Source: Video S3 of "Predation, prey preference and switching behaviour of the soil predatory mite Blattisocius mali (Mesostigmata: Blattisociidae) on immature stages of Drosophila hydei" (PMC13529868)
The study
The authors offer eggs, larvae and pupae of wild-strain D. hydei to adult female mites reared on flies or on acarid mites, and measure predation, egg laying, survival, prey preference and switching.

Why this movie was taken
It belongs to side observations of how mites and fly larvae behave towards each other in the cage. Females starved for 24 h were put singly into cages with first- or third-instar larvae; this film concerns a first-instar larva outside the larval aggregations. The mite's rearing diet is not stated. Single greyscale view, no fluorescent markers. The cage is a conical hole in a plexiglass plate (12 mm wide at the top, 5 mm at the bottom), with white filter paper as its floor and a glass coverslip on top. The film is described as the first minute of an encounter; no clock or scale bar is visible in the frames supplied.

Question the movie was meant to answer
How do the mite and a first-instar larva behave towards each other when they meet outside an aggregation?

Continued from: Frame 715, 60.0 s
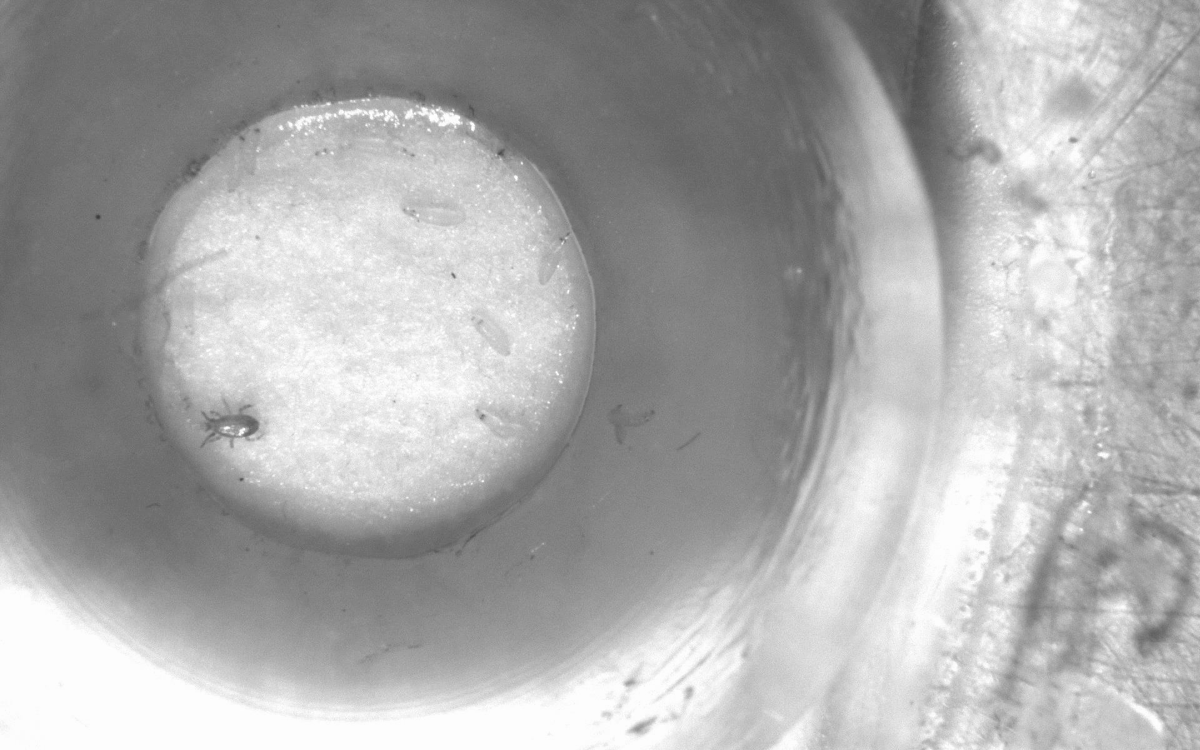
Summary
A starved female mite, probably relying on touch and odour, holds a first-instar larva about as long as herself; the grip depends on her chelicerae, the resistance on the larva's body-wall muscles. The larva stays at her mouthparts through the minute, though its translucent body is often faint. From 0 to 6 s it stretches, curls and swings, then hangs straighter until it rounds up again at 9.4 s. Between 10.5 and 15 s the mite backs toward the floor's edge with it. A quiet spell follows. At about 22.3–25.4 s the mite turns almost full circle (about 325°) around her mouthparts while the larva thrashes. From 27.9 to 31.7 s she braces over a compact larva; she then carries it to the rim, where it curls again at 38–40 s, and at 42–44 s backs off with it. After about 45 s its movements dwindle, and at 60.0 s it is still in front of her mouthparts. Free larvae crawl and steer throughout, and two come very close to her.

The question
Largely answered for this pair. The mite keeps a lasting hold, probably with her chelicerae, while bracing, turning and backing; the larva bends, swings and stretches, and does not break free in the minute shown. The paper's caption for Video S3 says that the encounter lasted about 1 min 15 s and ended with the mite overcoming the larva and starting to feed, so that outcome lies beyond this film. It also agrees with cage tests in which starved females consumed about 10 of 20 first instars in 24 h (PMC10531691). The movie starts after contact, so it shows neither the approach nor who initiated it. Piercing and fluid uptake are never seen. The larva's identity rests on unbroken contact through faint stretches and a very fast turn. One encounter cannot show what is typical, or how behaviour differs inside aggregations.

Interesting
1. Free larvae did not avoid the struggle. One lay along the mite's flank with its head at her hind legs (about 15.5–22 s) and stayed close by at the rim; another brought its head to the captive's outer end (57.5–60 s). First instars may lack, or not respond to, an alarm cue from an attacked neighbour. Moderately sure for this film. Test: track larvae exposed to crushed-larva extract, an attacked larva or a blank.

2. The captive still curled after about 40 s of hold, then weakened. This argues against rapid paralysis, provided the cuticle was pierced early; exhaustion, fluid loss or slow-acting saliva could explain the decline. Low to moderate confidence. Test: film dyed larvae at high magnification, interrupt attacks at set times, and check wounds, movement and survival.

3. The mite ignored a second larva beside her hind legs and one near her forelegs while she held prey. Handling may suppress new attacks, or only contact at the front may trigger them. Moderately sure of the behaviour, unsure of the cause. Test: offer a second larva at the front or rear of mites with and without prey.

